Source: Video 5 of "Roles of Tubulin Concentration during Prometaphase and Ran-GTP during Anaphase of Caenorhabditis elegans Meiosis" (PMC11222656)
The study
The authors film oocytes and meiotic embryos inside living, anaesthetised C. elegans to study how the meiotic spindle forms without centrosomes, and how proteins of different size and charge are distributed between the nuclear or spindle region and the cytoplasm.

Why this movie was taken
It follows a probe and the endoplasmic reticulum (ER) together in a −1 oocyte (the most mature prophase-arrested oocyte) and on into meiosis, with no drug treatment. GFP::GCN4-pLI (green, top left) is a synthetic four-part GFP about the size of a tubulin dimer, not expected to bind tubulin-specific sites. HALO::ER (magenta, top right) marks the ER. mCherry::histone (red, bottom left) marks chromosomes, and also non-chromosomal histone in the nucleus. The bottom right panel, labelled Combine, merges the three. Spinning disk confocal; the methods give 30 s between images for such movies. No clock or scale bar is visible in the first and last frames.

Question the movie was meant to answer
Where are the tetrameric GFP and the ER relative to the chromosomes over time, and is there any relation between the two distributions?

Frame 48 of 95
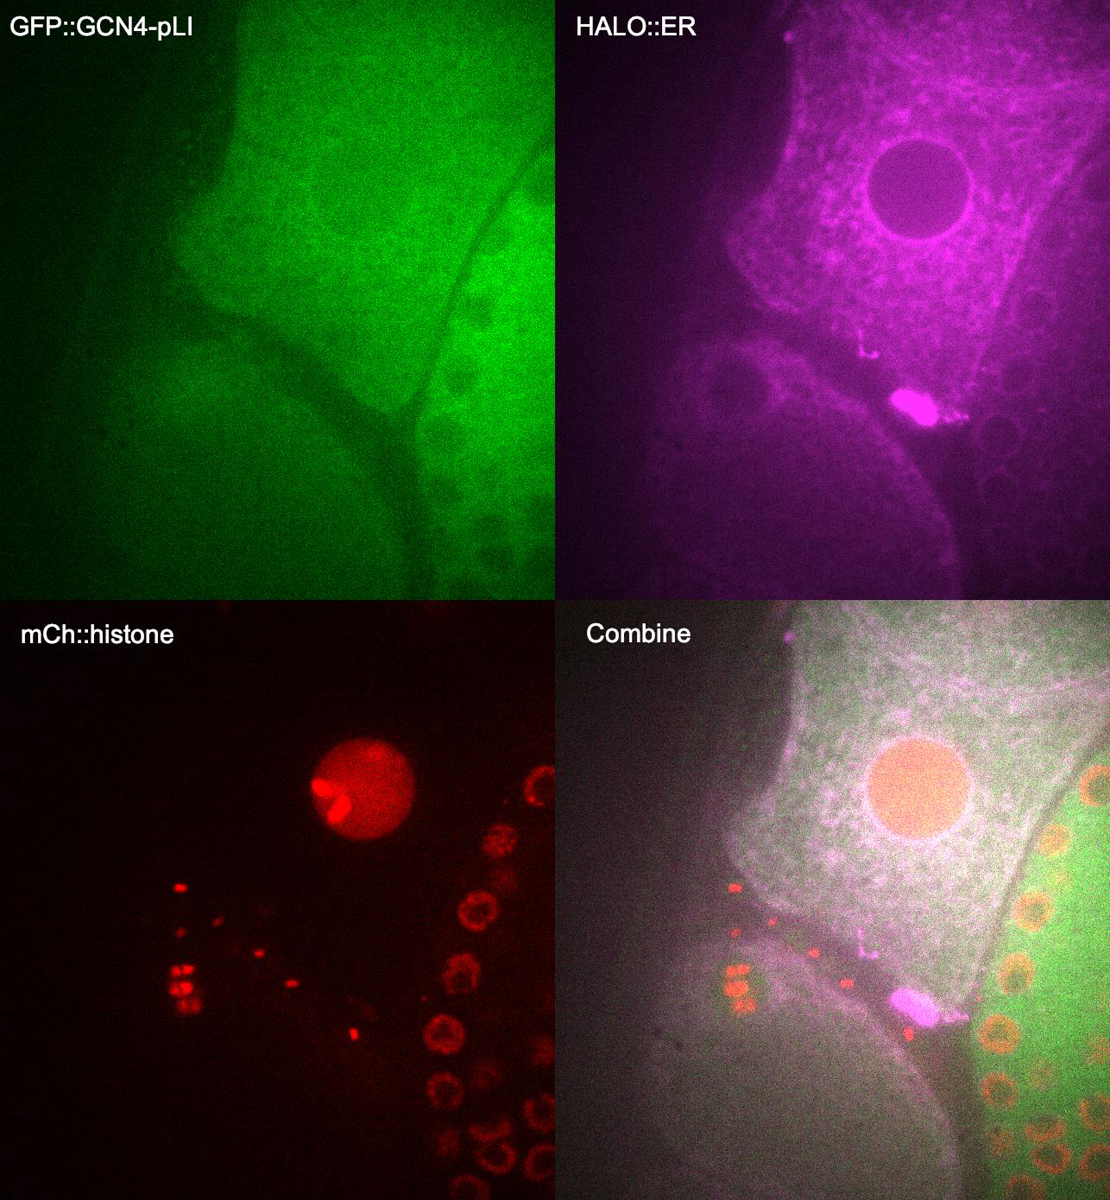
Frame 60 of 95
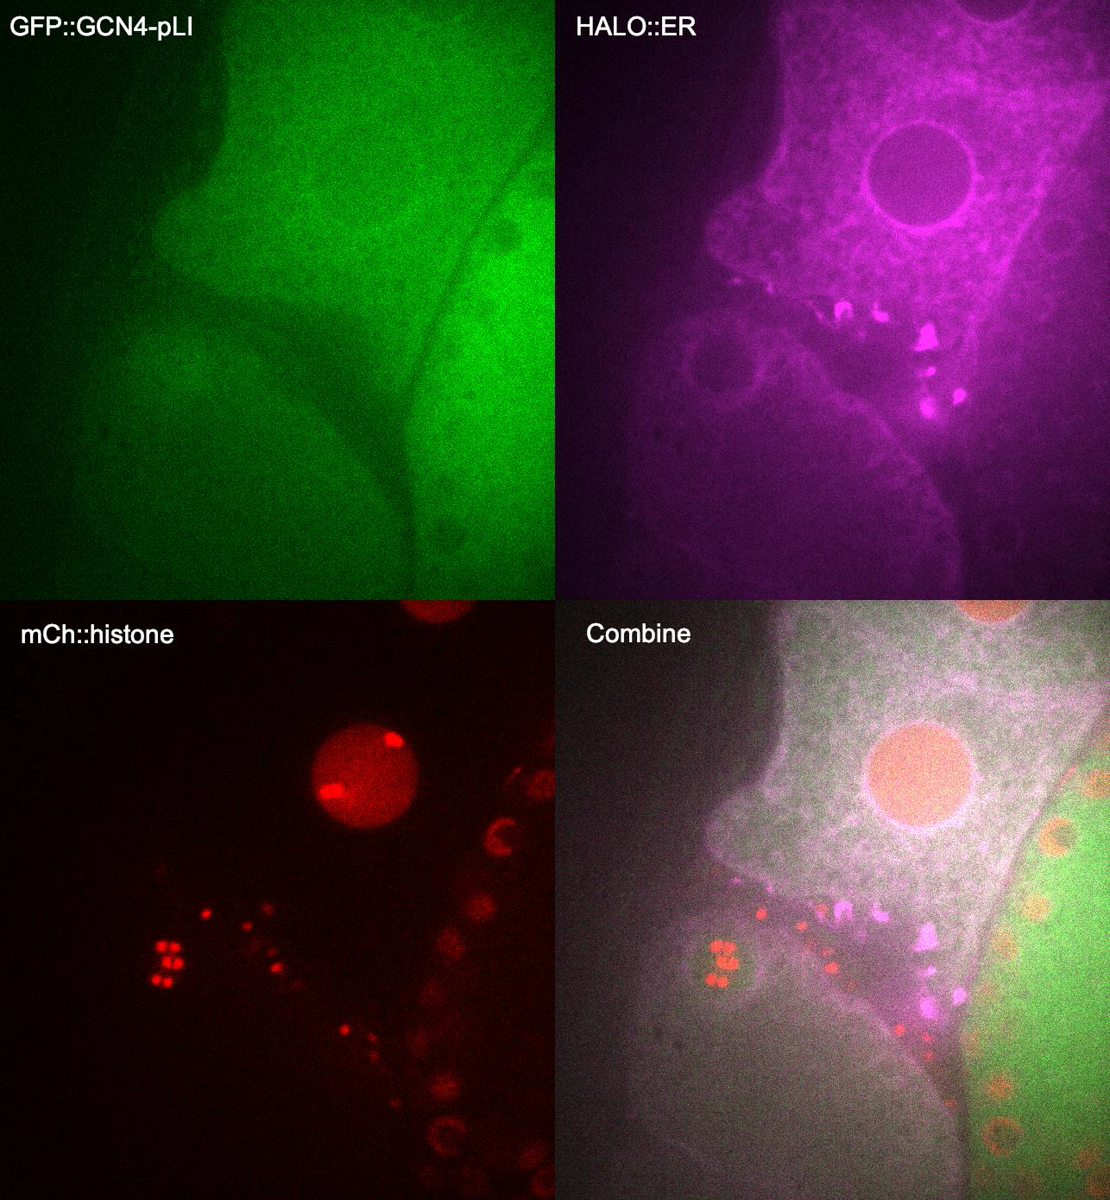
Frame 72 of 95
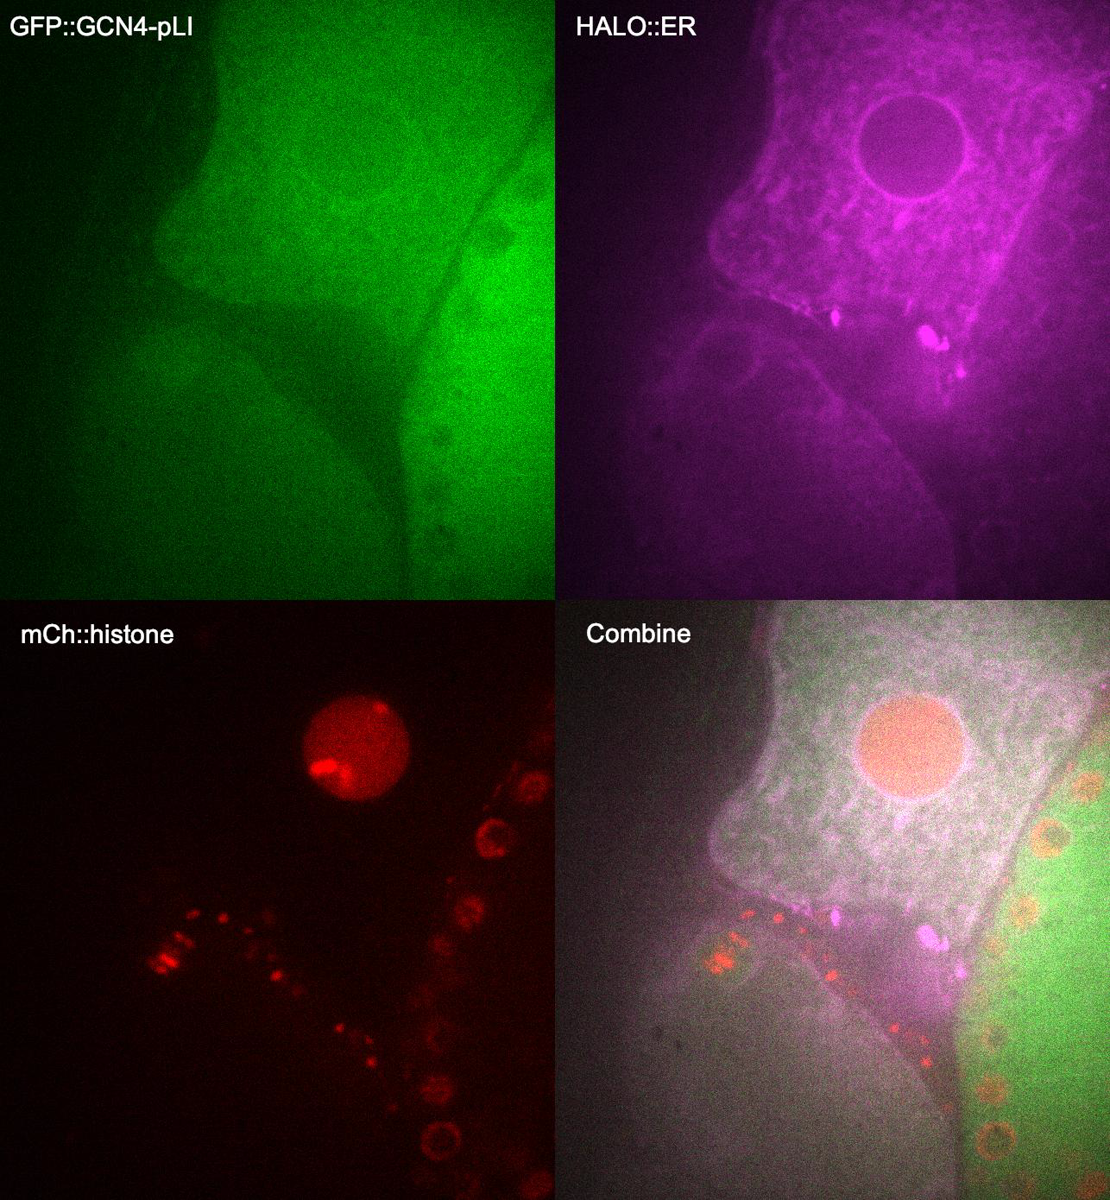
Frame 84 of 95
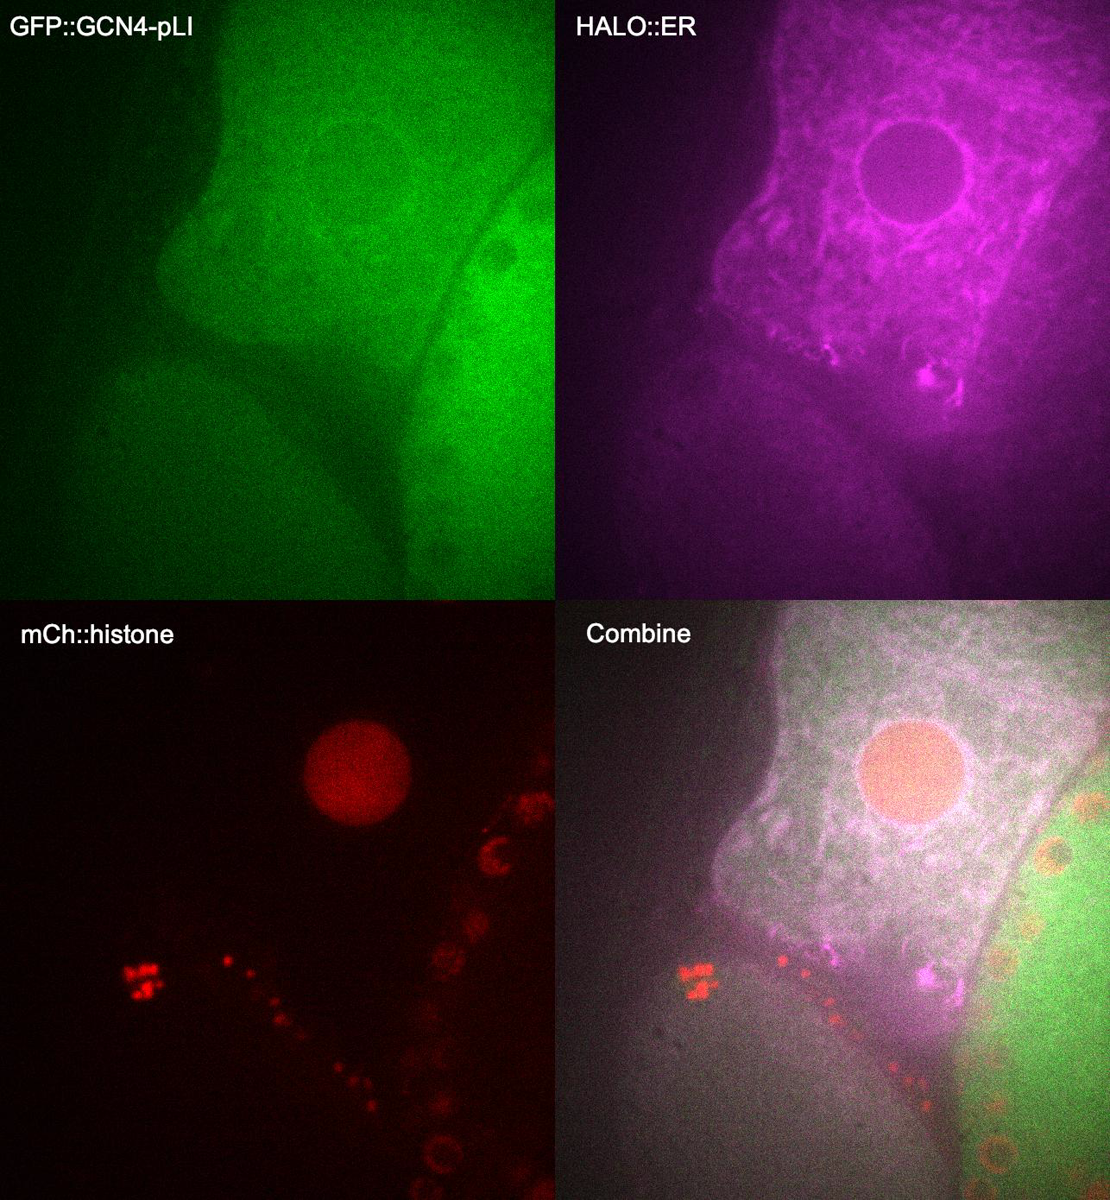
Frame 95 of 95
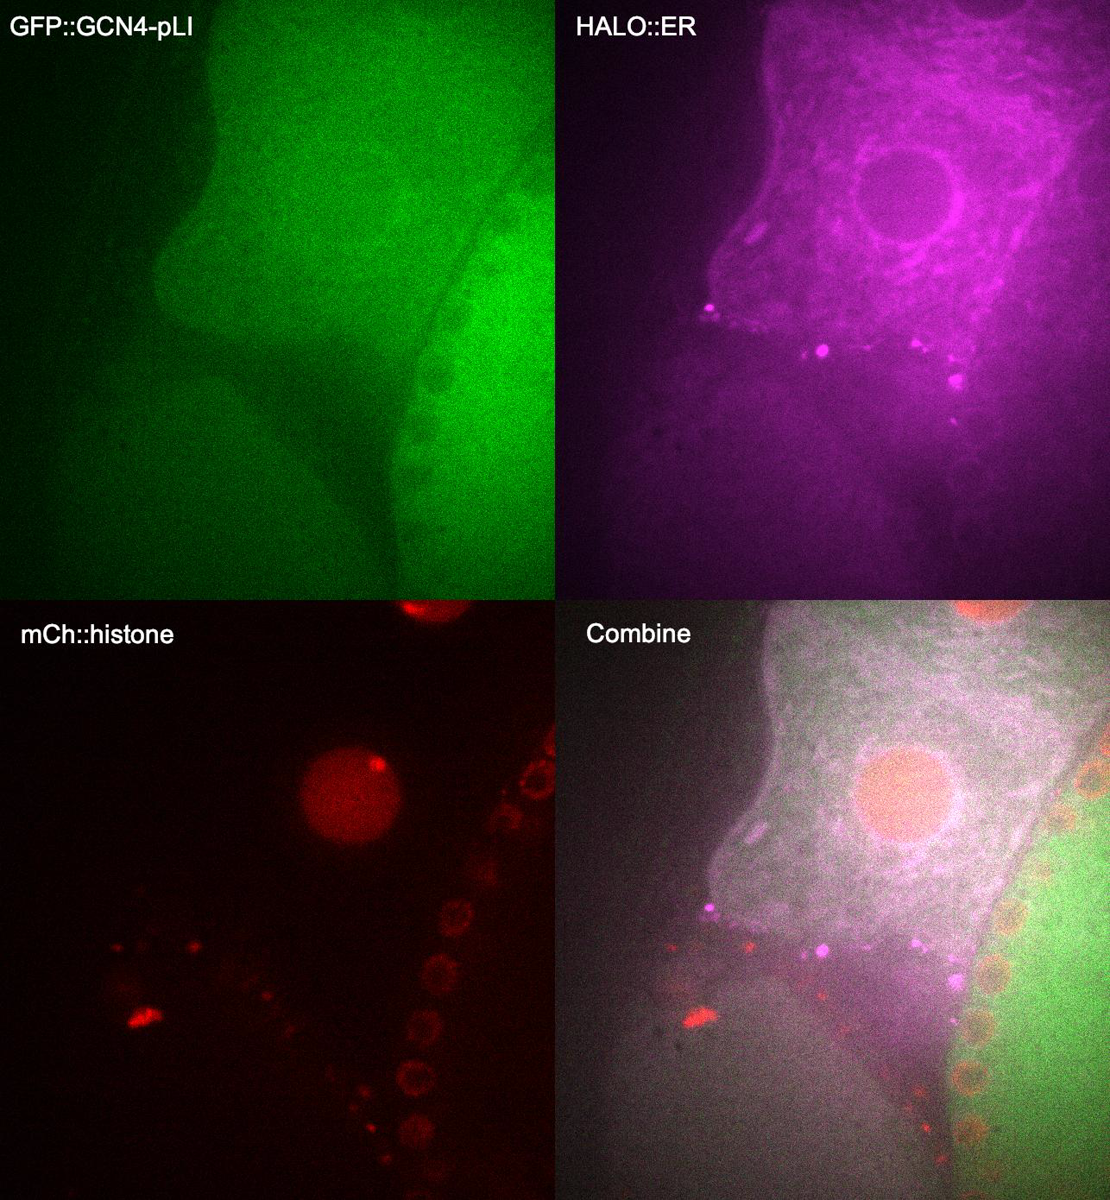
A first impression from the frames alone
The ER-poor pocket and the tetramer excess disappear together as homologs separate. Seen: tetramer excess and ER depletion are present through about frame 82, lose definition at frames 83-84 and are gone by about frames 86-90, while at least one chromosome plate stays sharp. Inference: anaphase either lets ER invade and displace soluble protein, or changes both together. It suggests the exclusion zone is cell-cycle gated rather than a passive remnant of the nucleus. The cortex is close and signal is weak, so the order is unresolved.

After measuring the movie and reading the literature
Spindle's membrane wrap and protein pocket fade together
In one filmed worm egg, the membrane wrap around the spindle and the tubulin-sized protein gathered inside it both fade around the time paired chromosomes separate, which the source paper already states in this movie's legend.

First, the limits. Only 1 meiotic spindle carries both labels. No available file has z-stacks, shorter intervals or a block of anaphase, so cause and exact order cannot be tested. Complete loss is also not secure: depending on how the local reference is drawn, the final GFP ratio is 1.02-1.21 and the final ER ratio 0.95-1.13.

In C. elegans oocytes the metaphase I spindle lies in an ER-poor pocket enriched in tubulin-sized protein. The first reader reported that pocket and excess vanish together as homologs separate. The directions are confirmed: in 24 of 24 usable analysis settings the tetramer excess falls and the ER deficit shrinks, while 64 off-target measurements stay near 1. In the main setting GFP goes from 1.17 at frames 70-76 to 1.03 at 90-95, and ER from 0.78 at 47-63 to 0.97. Two plates are first resolved at frame 83.

The timing is not as stated. ER contrast is already shrinking from about frame 64 and its rim is indistinct by 77-80. ER passes its halfway point before GFP in 22 of 24 settings; 2 settings reverse this. These settings re-measure one cell, and the spindle changes view at 70-76 beside a bright neighbouring oocyte, so I do not claim an order.

Other movies support part of it. In Video 4 (1 embryo, no ER label) a tubulin probe falls from about 1.4 to about 1, much of it before two plates are clear, and returns at metaphase II. In Video 10 (1 mitosis) ER rises between the plates while GFP falls only from 1.27 to about 1.16, so dispersal there is partial by this measure.

The source paper already reports the event. This movie's legend says the probe 'disperses at anaphase I when the ER envelope around the spindle disperses'. Fig 4D plots ratios near 1 at anaphase I, Fig 5D shows ER dispersing and Fig 6C-D shows tubules at anaphase. Other figures opened (3, 7, 8, S3-S5) do not address the order. The authors favour an ER-sheet envelope that keeps organelles out; a referee called the ER data 'only descriptive'. The group's later paper forced ER into metaphase spindles but did not follow soluble protein.

Verdict: a real change in this cell, already the authors' stated conclusion. The cell-cycle reading is supported by re-accumulation at metaphase II; that ER invades and displaces protein is untested. Nothing new is established.

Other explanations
1. Plane change, spindle rotation and glare explain the whole loss: probability 0.12. For: chromosome view changes around frames 70-76, bright neighbouring oocyte ER, final ratios depend on sector. Against: inner plate remains in view, off-target sites stay near 1, Video 4 repeats the GFP loss. As a contributor to the early ER decline, about 0.6.
2. Bleaching or display scaling: 0.03. For: 25-30% signal drop. Against: local ratios, with flat off-target sites; subtracting an estimated background keeps both directions.
3. Real order, ER opening before protein leaves: 0.12. For: 22 of 24 settings, but these are re-measurements of 1 cell, not independent. Against: 2 settings reverse it; rotation and glare affect ER more; Video 4 loses its probe before plates are clear.
4. Smaller spindle near the cortex diluted in a fixed disc: 0.05. For: smaller chromosome group from frame 73. Against: GFP ratio rises at 70-77.

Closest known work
Nearest: PMC11222656, the source (opened). Same movie, same joint dispersal, same envelope model. Differs only in giving stages, not a frame-by-frame order.
PMC11042349, its preprint (opened in passages): same statement for the same movie.
PMC12495482 (opened; same group, 2025): forced ER into the metaphase I spindle and found wider spindles; no soluble-protein measurement and no anaphase time course.
PMC4331435 (title and opening only): cyclin A and mitotic ER reorganisation in Drosophila embryos; different organism and division.
Poteryaev 2005 and Schweizer 2015: cited by these papers, not found or opened.
Left as new: nothing established; only the possible ER-before-protein order.

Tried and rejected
Video 4 first run locked onto the burnt-in clock and was discarded; redone with hand-placed seeds, where frames 10, 44 and 55-62 are unreliable (lost spindle or cortex contact). Video 10 first run included dots outside the embryo; redone at the midpoint between plates. First robustness script crashed; fixed in a check, with 12 of 36 settings unusable. Sigmoid fits over frames 70-95 alone were too wide to use. Frame differences over 82-92 suggest no splice or repeated frame. An earlier draft said both signals are gone by 90-95 and that the inner plate stays sharp to 95; both are narrowed here.

